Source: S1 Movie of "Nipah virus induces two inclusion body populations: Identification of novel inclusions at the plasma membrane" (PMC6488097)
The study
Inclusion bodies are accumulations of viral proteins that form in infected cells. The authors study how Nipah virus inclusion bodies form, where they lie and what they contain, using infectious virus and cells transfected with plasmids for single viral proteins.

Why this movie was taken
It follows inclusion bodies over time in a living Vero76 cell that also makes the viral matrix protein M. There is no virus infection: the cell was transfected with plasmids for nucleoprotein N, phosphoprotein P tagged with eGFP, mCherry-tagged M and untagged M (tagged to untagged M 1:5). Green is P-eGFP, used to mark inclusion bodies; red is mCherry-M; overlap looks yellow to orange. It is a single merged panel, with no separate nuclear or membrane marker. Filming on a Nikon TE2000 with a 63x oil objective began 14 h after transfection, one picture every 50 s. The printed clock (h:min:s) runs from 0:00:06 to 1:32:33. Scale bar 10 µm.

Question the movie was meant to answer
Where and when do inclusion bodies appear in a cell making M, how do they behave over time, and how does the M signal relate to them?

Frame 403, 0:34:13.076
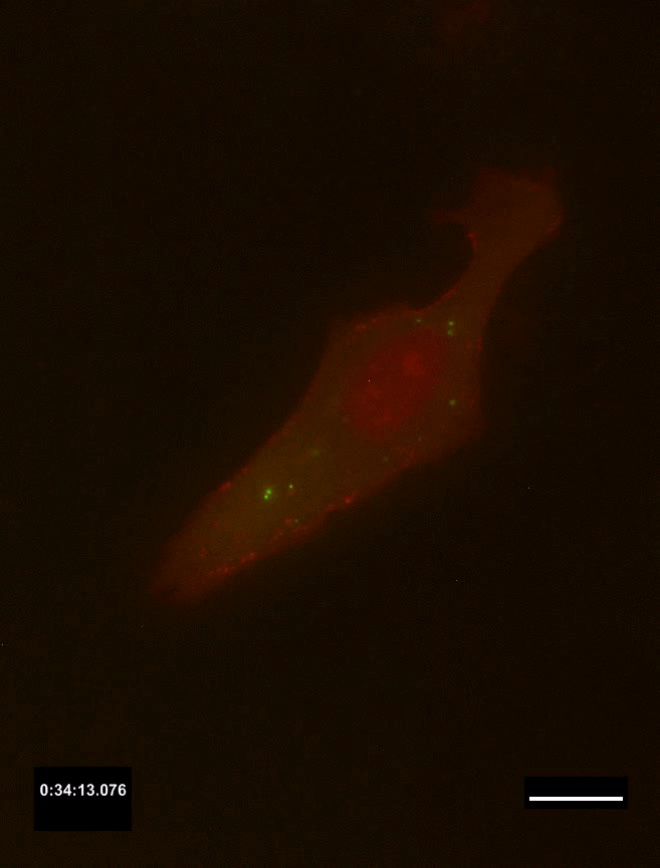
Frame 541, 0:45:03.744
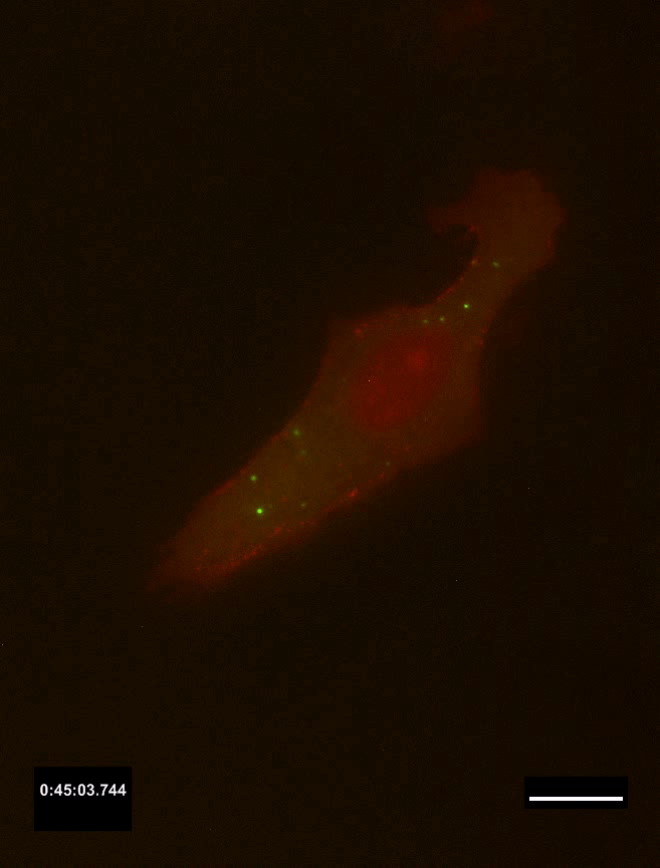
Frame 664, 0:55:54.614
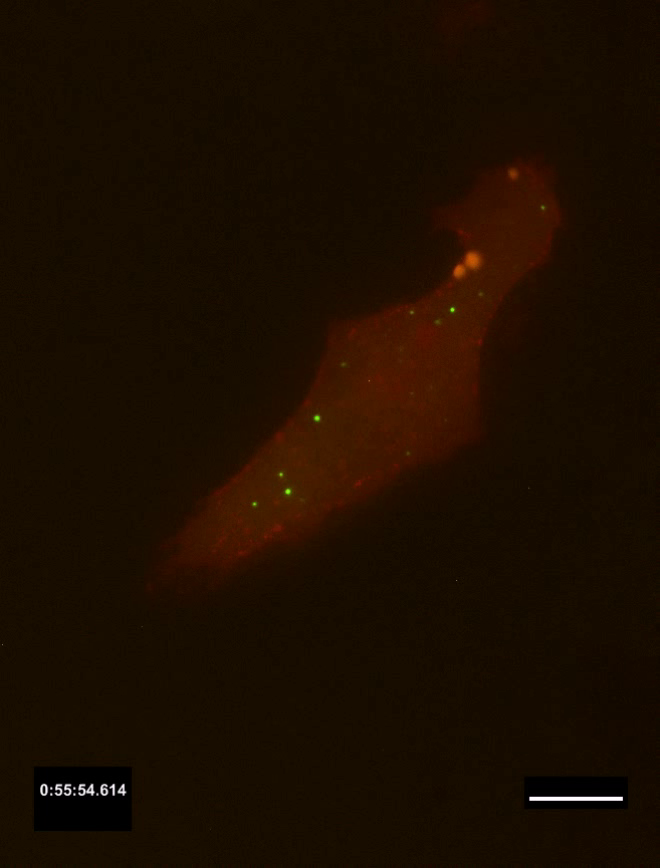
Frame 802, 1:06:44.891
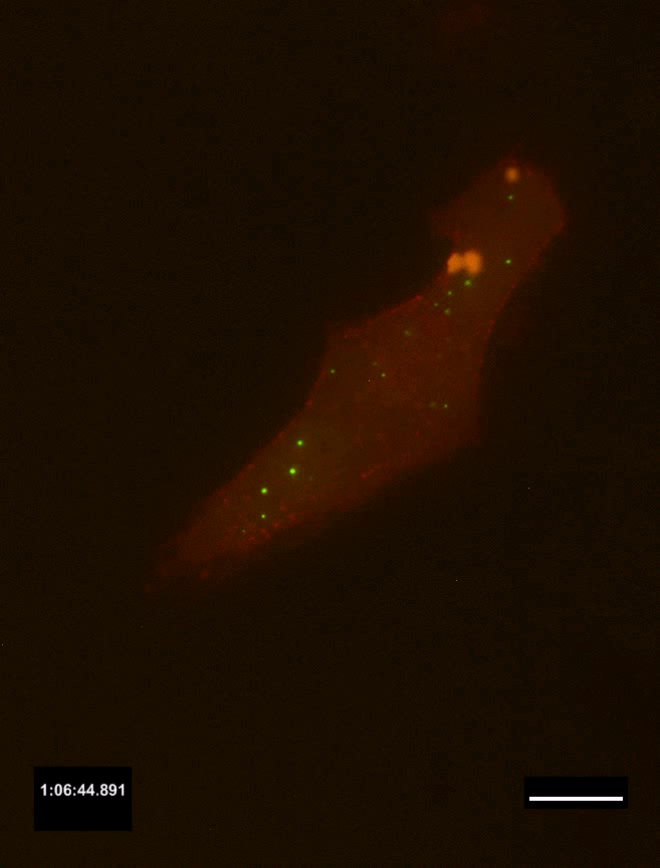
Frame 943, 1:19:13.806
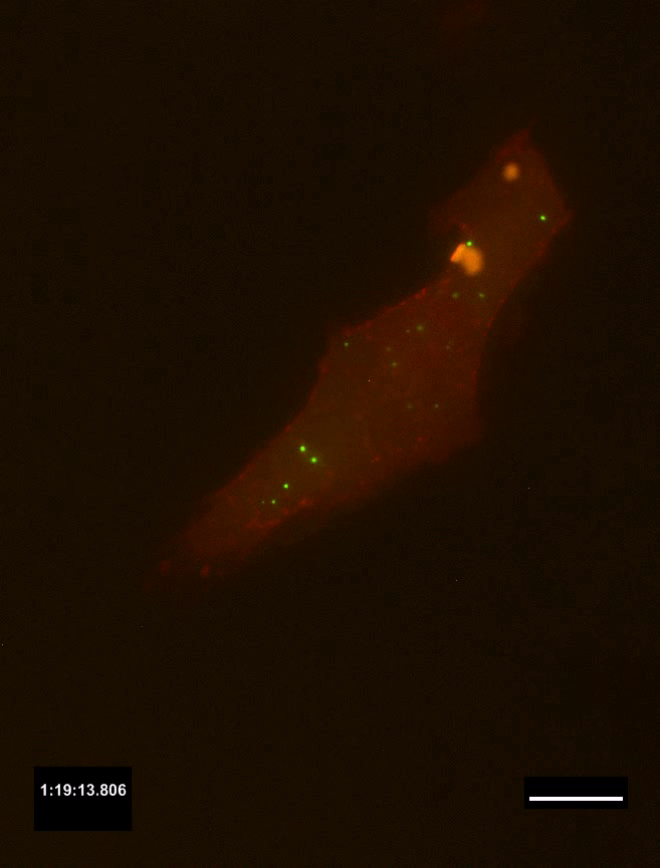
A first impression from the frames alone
The nucleus abruptly stops excluding P and loses M within minutes, without cell rounding. Frames: P exclusion disappears between 49:14 and 50:04, M contrast falls over about 4 min, and neither recovers by 1:32:33. Regulated M export would explain M loss but not P entry. Inference: the envelope barrier failed through rupture, early mitotic breakdown, light damage or an effect of M or its assemblies. The cell remains spread for more than 40 min, which argues against ordinary mitosis, and the lack of recovery is unlike the quick repair known for many interphase ruptures. The background does not predict it. The tapering tip also blurs around this time, so some focus change cannot be excluded, but in widefield it should not erase a whole nucleus this fast.

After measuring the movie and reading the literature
One cell's nucleus suddenly leaks and stays leaky
In the one filmed cell making Nipah virus N, P and M proteins, the barrier around the nucleus fails, nuclear and cytoplasmic proteins mostly mix within about two minutes, and separation does not return in the remaining 42 minutes although the cell stays spread; the cause is untested.

This is one event in one cell, and the tests that would name its cause (DNA, lamin and import markers, depth, light dose, more cells) cannot be run on this movie.

A healthy nucleus keeps large cytoplasmic proteins out. For 48 min this one does: P-eGFP is dim inside and M is bright, including nucleolus-like spots. Then, between frames 583 and 593, P rises and M falls over the same nuclear footprint within one 50 s step. Absolute nuclear P levels off by 613. P exclusion does not return and M stays near the surrounding level to 1:32:33. Blurring frame 583 cannot push nuclear P above its surroundings, and M export cannot bring P in. The barrier failed.

One image earlier, P seems to enter only at the pole facing the neck (39% against 6-9%), while M rises just outside that pole, about four SD above earlier variation. That suggests a local breach, but M inside the pole fell least at the next image, so local deformation remains possible.

I favour rupture of an interphase or stressed nucleus (about 55%): no rounding, no visible chromosome plate or division in 42 min, and an active lamella. Mitotic entry (about 25%) stays open, since it also begins at a single hole. A P-poor spot at the old nucleolus persists, but its M enrichment fades, so it is weak evidence. Early death or stress leakiness is third.

One argument of the first reader must go. A large cytoplasmic protein can stay in a nucleus at least 150 min after rupture even when it reseals. M, which carries import signals, is the better test, and its failure to return suggests no functional recovery unless M is held elsewhere. Ruptures of about 30-240 min are known in lamin-deficient cells. The slow part of the M loss may include flattening or focus drift.

A role for M is untested. The single scorable cell without M did not leak in 89 min, but one M-containing syncytium in Fig 2B also excludes N from its nuclei. Membrane inclusions begin about 4 min before the leak and grow without a clear break, so released M does not start them.

The passages of the paper I found do not mention the event, although Fig 4A shows the nucleus red at 0:45 and gone at 0:55. Most growth of the membrane inclusions in this movie therefore happens after the nuclear barrier has failed. Nuclear rupture is well known; what is new is this single instance.

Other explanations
1. Mitotic envelope breakdown without rounding, about 25%. For: fast mixing; focal start known there; fading nucleolar M; in the wide mask a small P rise at 553-583 (0.865 against 0.797, p=0.0015), though the tighter mask is flat until 573. Cells can be held flat in mitosis (Rap1*). Against: 42 min with no visible plate or division, active lamella. Without a DNA marker it stays open.
2. Early death or stress permeability, about 15%. For: early leakiness to a 104 kDa protein is described. Against: no blebbing, shrinkage or signal loss for 42 min.
3. Light damage or overexpression stress as trigger: overlaps the best reading and rival 2, untested. The 1 scorable S2 cell did not leak, but exposure and channels may differ.
4. Focus change as the whole explanation, under 3%. Blurring frame 583 by up to 20 px moves the P ratio from 0.91 to 0.95 and 40 px gives 1.04, never 1.1-1.27. This is a two-dimensional blur, not a true optical test. Against my dismissal: red fine texture rises slowly after about frame 600 (about 1.13 to 1.20) and the lower tip changes, so some focus drift or flattening may add to the slow tail.
5. Regulated M export, under 2%: does not explain P entry.
6. Splice, bleaching or display scaling, under 1%: frame differences at 593 are ordinary and the channels move oppositely.

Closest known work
Nearest, opened in part: PMC10933478. In interphase rupture a 118 kD cytoplasmic reporter enters as NLS-GFP leaves; ruptures are typically repaired within minutes. Same two-way exchange. Left as new: one instance in a Vero76 cell making Nipah N, P and M, in which M does not return in 42 min.
PMC7529418, opened in part: review; spontaneous ruptures in about 8% of osteosarcoma cells, durations about 30-240 min in lamin-deficient fibroblasts, Vpr-linked ruptures in 2001. So neither spontaneity nor duration is new.
PMC3814971, opened in part: parvoviruses break the envelope through mitotic enzymes; different virus and route.
PMC2978725, opened in part: Nipah M nuclear transit over hours by NLS, NES and ubiquitination; regulated, not a leak.
PMC7184752, opened in part: leakiness in apoptosis. PMC5778756, opened in part: mitotic permeabilisation in flat cells.
PMC6076271 and PMC12197414, not opened (abstract openings): henipavirus M in nucleoli.
Ten searches returned no title or shown abstract reporting nuclear rupture with a henipavirus M protein; limited search.

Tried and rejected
Focus as sole cause: simulated blur does not reproduce it. Splice: none at the event. Slow P leak before the event: present in the wide mask (p=0.0015), absent in the tighter mask, not claimed. Inclusions entering the nucleus: spots in the inner nuclear area went from 0.3-1.0 to 1.6-2.1 per image, with a loose threshold and no depth, not claimed. Persistent M-rich nucleolus to the end: withdrawn, its red fades to the surround by 1003. Spot-sharpness focus measure: dominated by a fixed hot pixel, discarded. First S2 ring measurement: misplaced, redone. M burst as the start of the inclusions: onset comes before the leak.

